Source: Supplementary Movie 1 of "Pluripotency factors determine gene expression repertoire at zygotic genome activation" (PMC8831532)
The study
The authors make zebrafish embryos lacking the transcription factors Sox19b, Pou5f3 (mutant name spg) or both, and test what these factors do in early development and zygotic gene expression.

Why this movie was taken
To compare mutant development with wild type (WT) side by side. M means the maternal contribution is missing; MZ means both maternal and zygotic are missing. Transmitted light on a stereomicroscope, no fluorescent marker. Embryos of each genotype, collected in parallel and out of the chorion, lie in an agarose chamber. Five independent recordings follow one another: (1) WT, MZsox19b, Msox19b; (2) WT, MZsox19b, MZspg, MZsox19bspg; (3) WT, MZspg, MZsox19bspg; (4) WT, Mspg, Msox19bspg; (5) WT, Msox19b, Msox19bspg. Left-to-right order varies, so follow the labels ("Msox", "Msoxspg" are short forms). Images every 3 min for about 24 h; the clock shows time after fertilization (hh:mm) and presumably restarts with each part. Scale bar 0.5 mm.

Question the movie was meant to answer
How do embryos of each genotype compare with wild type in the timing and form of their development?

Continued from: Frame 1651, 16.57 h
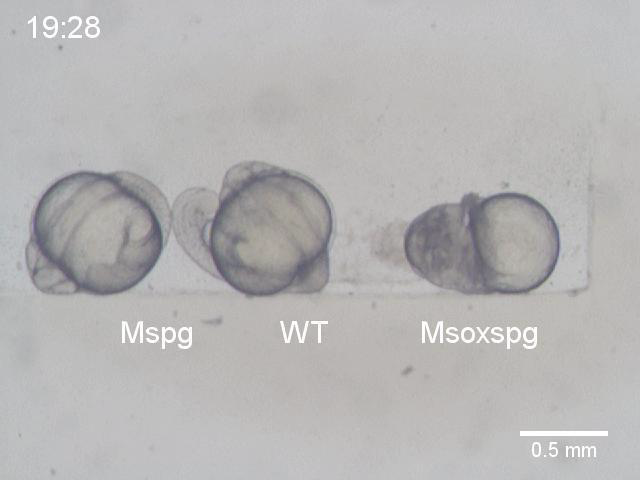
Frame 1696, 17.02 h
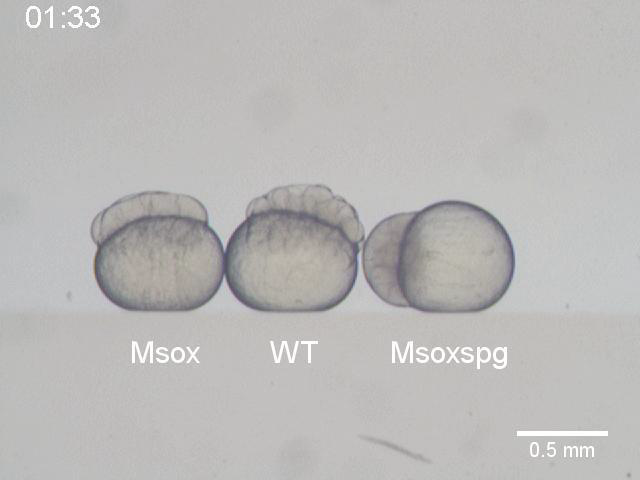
The fifth recording starts again with fresh embryos in early cleavage, when divisions run on maternal stores and the paternal genes that could rescue these mutants are probably still silent. At 01:33 WT's blastomeres bulge as separate lobes, while Msox carries taller cells pressed side by side under a smooth outline. Both fit roughly the 16-cell stage, perhaps slightly later in WT, but cell-cycle phase or viewing angle could explain the difference. Msoxspg lies with its cap to one side and partly behind the yolk; faint furrows show that it is dividing, but its stage cannot be judged.

Granular streaks beneath the caps of WT and Msox probably mark cytoplasm still feeding the blastomeres. This set can test whether Msox again lags and recovers, and whether the double mutant's constriction and rupture recur.

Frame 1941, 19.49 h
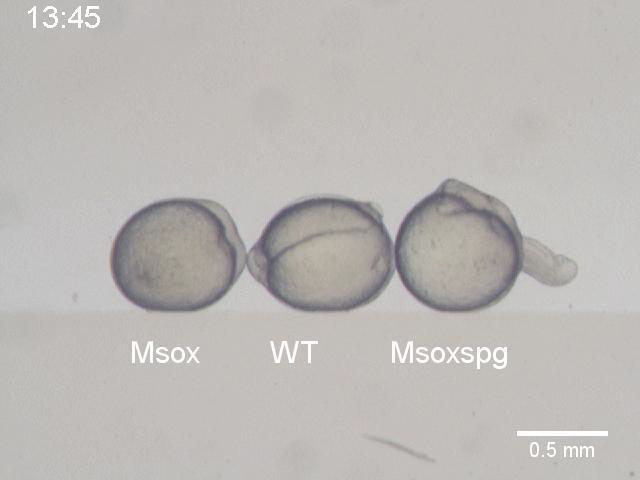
The double mutant takes a different course from its counterpart in the fourth recording: it covers its yolk without an obvious collar and then throws out a rod of tissue. At 05:33 its cell-yolk boundary is only bowing. By 06:45 the margin is thickened at both profile edges, more on one side, and by 07:33 cells cover over half the yolk and the thicker side stands up as a knob, probably the germ ring with an exaggerated dorsal shield. By 09:33 a rim surrounds the visible yolk, though an end-on view could hide an opening. A bulge that appears at about 11:20 and is pointed by 11:45 becomes, by 13:45, a rod about 0.35 mm long standing free of the yolk, opposite a ridge of folded tissue.

The rod is probably trunk or tail tissue that kept converging and extending but failed to wrap round the yolk; extruded cells are an alternative. Dorsalization, with too many cells adopting dorsal fates, could explain this, as it could the fourth recording's waist and rupture; this embryo would be the milder case.

WT shows an axis from about 11:20 and has a pale, probably head, end and a small bud by 13:45. Msox, round until 11:45, is only now raising an axis, repeating its delay of about two hours and its recovery.

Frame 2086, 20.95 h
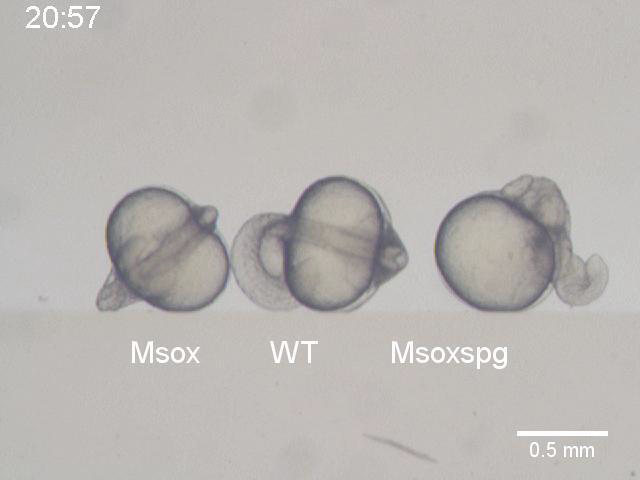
Zygotic gene products let this Msoxspg embryo build a recognizable but short body axis, though not its normal wrap around the yolk. The ridge swells from 14:57 into a head with folds and rounded compartments, probably brain and eye rudiments. The free rod curls at its tip, and a strip of tissue along one side of the yolk joins the two. This supports reading the rod as trunk or tail rather than extruded cells. After about 17:21 it changes mainly in curl. Curled, shortened trunks are typical of dorsalized zebrafish, but only fate markers could confirm that here. Dense tissue beside the trunk may be crowded or dying cells.

Msox raises both axis ends, and paired axial lines deepen into a waist across the yolk by 20:57, continuing its delayed recovery. WT then turns, revealing a much longer curled tail; muscle twitching probably helped.

The double mutant neither ruptures nor collapses here, so the fourth recording's outcome is not inevitable.

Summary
In every recording, cells cleave on top of an undivided yolk, driven by maternal products, and mutants keep close pace with WT (01:18 to about 03:30). The genotypes separate at doming, soon after zygotic transcription should begin. WT domes at about 04:15 to 04:45, spreads over its yolk, raises an axis by about 09:00 to 11:30 and has a free, curled tail by about 17:30 in most recordings. Embryos lacking Sox19b dome up to about 40 minutes late, build an axis two to three hours late and free their tails later. MZspg domes more than an hour late and spreads unevenly, with a ragged margin. MZsox19bspg domes sooner than MZspg but heaps its cells and squeezes out yolk (08:09–09:09). In both, the cell layer later draws back off much of the yolk into a one-sided mass (about 12:00–15:00), with no tail. Mspg recovers a delayed axis by 14:40. One Msox19bspg embryo stretches, constricts in the trunk and ruptures at 17:40; another builds a short, curled axis. Pou5f3 and Sox19b probably set the timing of early zygotic genes that coordinate cell movements, with zygotic supply partly compensating.

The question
The movie answers this clearly for form and partly for timing. Without Sox19b, development is late but broadly normal: MZsox19b is still round at 12:04 in the second recording beside a WT with an axis, and Msox has a shorter tail at 20:57 in the fifth. Without Pou5f3 from either source, epiboly is late and uneven (third recording, 09:09), and no normal axis follows. Losing both is worse for final form but not for early timing: the double mutant domed before MZspg in the second and third recordings, and Msox19bspg spread no later than the single maternal mutant beside it in the fourth and fifth. Mspg is delayed but has an axis (fourth recording, 14:40), whereas Msox19bspg is severely abnormal. Changing views, few embryos and no gene-expression readout limit exact delays and mechanism.

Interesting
First, two Msox19bspg embryos diverge: one elongates, narrows behind its head folds and ruptures, the other extends a short, curled trunk off its yolk. Both could be dorsalization of different strength, with excess dorsal cells converging abnormally; lysis and circumferentially expanded neural tissue are known in another severely dorsalized mutant (PMC3814294). I am moderately confident for both. Dorsal and ventral markers, phospho-Smad staining and restoring BMP signalling in many embryos would test this.

Second, the double mutant starts epiboly sooner than MZspg. Perhaps Sox19b and Pou5f3 oppose each other on some early genes, so that removing both partly restores timing. I am fairly unsure, since tilt affects single embryos, but the order repeats. Scoring doming in many embryos and timing zygotic transcripts in all genotypes would settle it.

Third, Msox and MZsox19b both lag, suggesting that maternal Sox19b sets the early pace. The lag seems to grow from under an hour at doming to two or three hours at axis formation, which would mean slower gastrulation rather than one fixed pause. I am moderately confident. Counting somites over time would show whether it grows further; timed sox19b mRNA injection would test the maternal window.

